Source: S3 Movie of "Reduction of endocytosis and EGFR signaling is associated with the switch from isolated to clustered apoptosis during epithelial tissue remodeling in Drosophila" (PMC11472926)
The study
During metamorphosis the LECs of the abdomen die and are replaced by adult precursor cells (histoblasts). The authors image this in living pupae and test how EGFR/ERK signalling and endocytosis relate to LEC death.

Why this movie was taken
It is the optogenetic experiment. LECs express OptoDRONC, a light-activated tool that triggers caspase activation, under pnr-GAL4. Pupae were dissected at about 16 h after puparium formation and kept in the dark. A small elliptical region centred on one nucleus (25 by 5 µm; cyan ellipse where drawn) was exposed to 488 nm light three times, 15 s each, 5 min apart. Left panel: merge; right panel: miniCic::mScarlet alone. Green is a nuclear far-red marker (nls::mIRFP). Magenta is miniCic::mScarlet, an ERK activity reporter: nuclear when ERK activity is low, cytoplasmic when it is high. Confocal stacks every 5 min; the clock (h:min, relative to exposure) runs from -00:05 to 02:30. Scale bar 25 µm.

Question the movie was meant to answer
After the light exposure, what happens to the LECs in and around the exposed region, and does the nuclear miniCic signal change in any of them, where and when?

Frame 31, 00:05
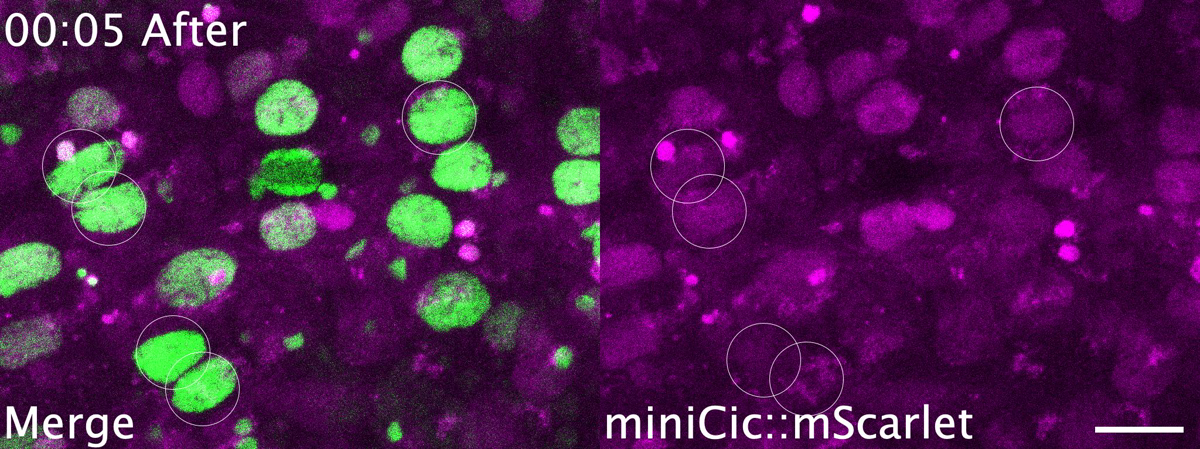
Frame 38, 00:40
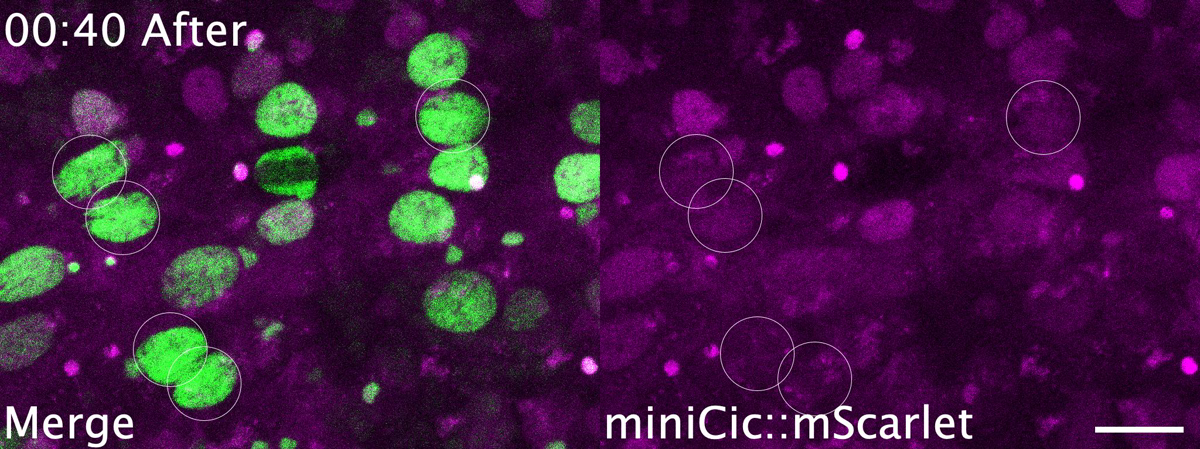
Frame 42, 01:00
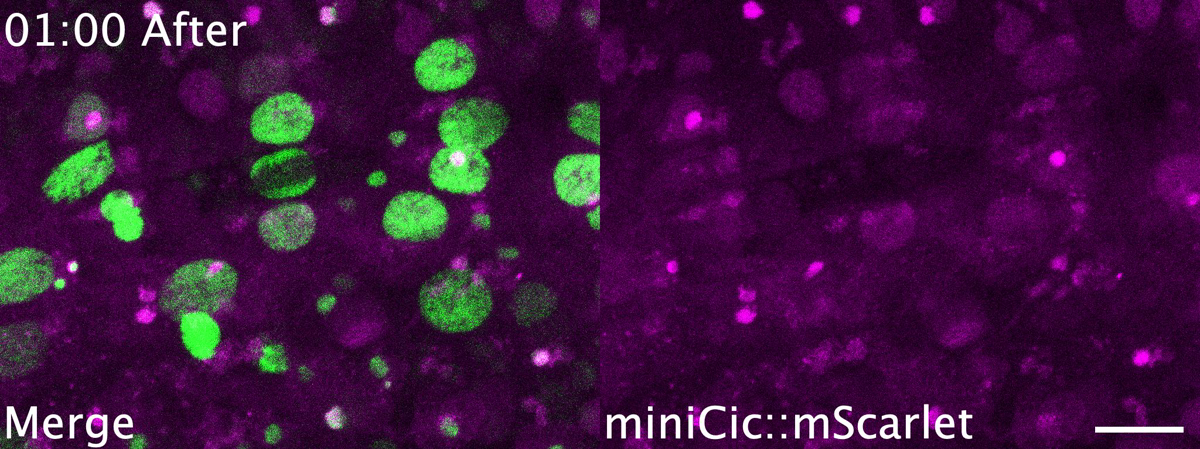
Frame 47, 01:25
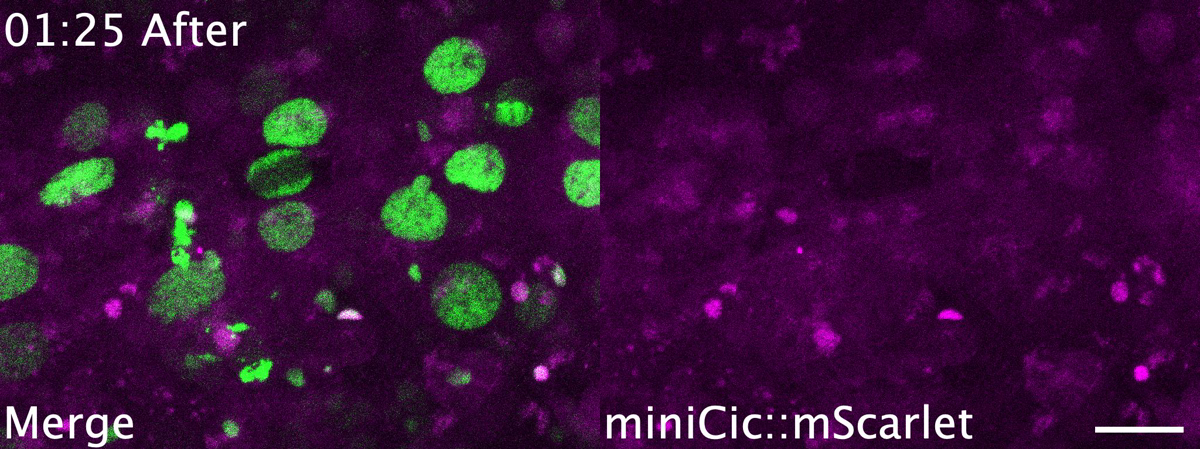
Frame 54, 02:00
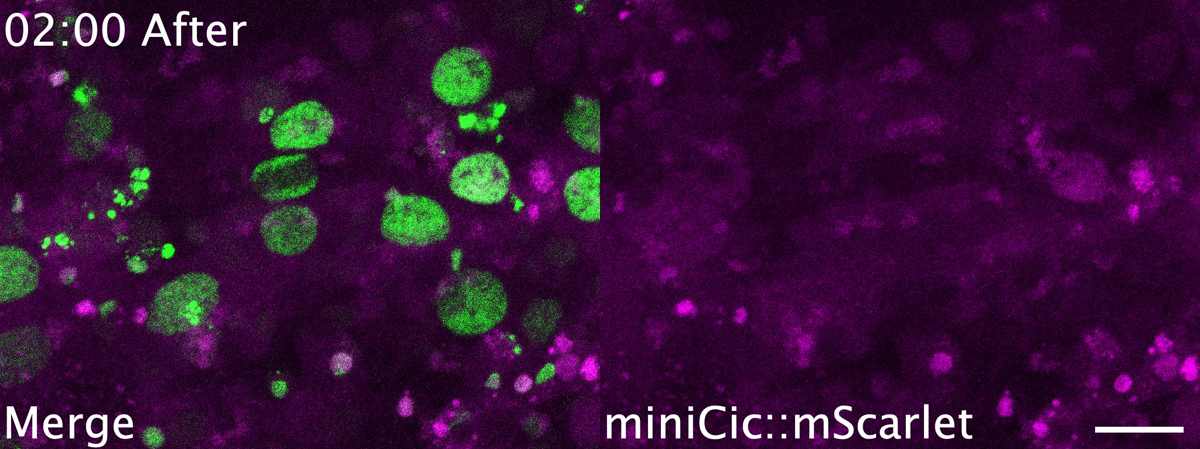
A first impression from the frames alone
Death skips the lit cell and its nearest row-mates and strikes LECs 45-65 µm away. Seen: the exposed LEC and both row-mates keep whole nuclei to 02:30, while five LECs on the two flanks collapse between about 00:50 and 02:00. This is the reverse of a light-triggered death centred on the strip. Inference: three explanations compete. The deaths may be developmental, or stray light may have activated OptoDRONC in sensitive cells. Alternatively, sub-lethal caspase activity in the lit cell may signal outward, with distant LECs more vulnerable than adjacent ones. The third would be new, but one movie without a control cannot favour it.

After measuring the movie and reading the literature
Laser-targeted cell survives while cells farther away die
In one fly pupa whose larval skin cells carry a light-switched death enzyme, the single cell hit by the laser and the two cells beside it kept whole nuclei for two and a half hours while five of nine cells about 45 to 67 micrometres away died, for a reason that this movie cannot settle.

The larval cell that received the laser (1 of 1) did not die. The beam reached it: from five minutes after exposure its nucleus carries a bleached band that never refills, inside a miniCic-dark patch about 31-46 µm long. That nucleus and its two row-mates, at 16 and 19 µm, are whole at 02:30. Five of the 17 nuclei followed, all 45 to 67 µm away, condense and break up between 00:55 and about 01:50. The first reader's observation is right for this one movie, with a slightly later start.

It does not show a rule that near cells are spared and far ones killed. Four of nine cells in the same distance band survive, as do all three farther out. Dead and surviving cells do not differ in distance (p=0.44), and sparing of the nearest five would arise by chance about one time in eight. What needs explaining is the lit cell, since weak global light kills the driver domain.

The test that would decide, an unexposed OptoDRONC pupa, is not shown, and no second OptoDRONC exposure is available. In the light-only control none of 18 nuclei that stayed in view died. This suggests that OptoDRONC is needed but, with one pupa each, not that the laser shot was.

My leading reading, at slightly under even odds, is technical: stray blue light acted on cells near their threshold, and the overexposed cell's tool, or the cell, was damaged. The cause is untested. A search for stray light as extra marker bleaching came out negative, though that test is insensitive. Before light, doomed nuclei were somewhat brighter, lower in miniCic and more elongated; these uncorrected differences fit equally well with deaths primed before the shot, the main rival. Uneven sensitivity to the same tool has been shown in the notum, but there it did not follow driver level. I found no ERK protection spreading from the lit cell. A death signal from the lit cell is not excluded but rests on geometry alone.

The paper already says that several cells die up to about 100 µm away, and the authors told reviewers that they do not know why. Fig 5A pictures the intact exposed nucleus and circles the same five deaths. I found no statement that the target survives, and Fig 5C draws the target as the dying cell. What remains new is small: that mismatch, and a difference of about half an hour between the clocks of Fig 5A and the movie.

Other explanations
1) Deaths primed before the shot (leaky OptoDRONC, dissection light, earlier caspase activity), independent of the beam: about 30%. For: the pre-light differences; 4 of 5 doomed nuclei lie in two touching pairs; it needs no stray light. Against: timing fits the reported window; it does not itself explain why the lit cell (1 of 1) survives a strong dose. Decisive control (unexposed OptoDRONC pupa) not shown.
2) Ordinary developmental deaths: about 10%. For: a natural cluster of six in S1 (24:40-26:20) also contains touching pairs. Against: about 16 h APF, early deaths described as isolated, 0 of 18 in S4.
3) Non-cell-autonomous death signal from a sub-lethal lit cell: about 5%. For: geometry only. Against: nearer cells spared, distance test p=0.44, no caspase readout.
4) ERK protection of the cells nearest the beam: about 5%. Against: in 11 survivors the loss of nuclear miniCic is unrelated to distance from the lit cell at 00:20, 00:30, 00:50 and 01:10 (rho -0.08, 0.02, -0.20, -0.33; all p>0.3) and to distance from the nearest dying cell (p>0.6); the row-mates still have about 73-81% of starting miniCic at 00:40. With n=11 a modest gradient could be missed.
5) Lit cell lacks OptoDRONC, or dies after 02:30: about 5%. Its marker is 213 against 235-250 in the doomed, so somewhat lower; OptoDRONC itself was not imaged.

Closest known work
Nearest opened: PMC11472926 (source). Same: the off-target deaths are stated and this field is pictured. Left over: that the exposed cell (1 of 1) outlives the deaths is visible in Fig 5A but, as far as I found, not stated or explained.
PMC13687027 (opened in part; notum optoDronc, pnr-GAL4). Same: mild exposure kills only some cells, mostly within 90 min; thresholds vary and past sub-lethal caspase activity sensitises cells; ERK pulses near dying cells shut caspases down. Differs: notum, broad mild exposure, caspase sensor, no lit-cell sparing or death outside the lit zone in the passages read; its thresholds did not follow GAL4 level, which speaks against reading much into our marker-brightness difference.
PMC3780540 (abstract only): apoptotic cells kill at a distance through TNF in wing discs; no light.
PMC5482817 and PMC10754905 (abstracts only): CRY2 clustering and CRY2 caspase-8 tools.
The 2021 notum ERK-feedback paper was searched for and not found in the open set.

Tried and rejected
Zone of death around the beam: distance p=0.44; the dead are clumped in distance (SD p=0.025), but that test was chosen after seeing the data.
Stray light seen as bleaching: no relation to distance (p=0.59) or to death (p=0.51).
ERK gradient from the lit cell: none; the same curves do show the movie-wide miniCic fall.
Streaky chromatin in doomed nuclei before light: seen in square windows, gone with eroded nuclear masks (p=0.30 or higher), so an edge artefact.
Mis-aimed laser: rejected by the bleach stripe and dark patch.
Drift or splicing: frames 31-60 are distinct. Automatic tracks of dying nuclei and of survivors 17 and 16 failed late, so fates were read by eye and late miniCic values of these cells are not used.
S4 control: 20 nuclei at start; 2 drift off the right edge; the lit one is too faint to track but visible to 02:25; 17 tracked to the end.

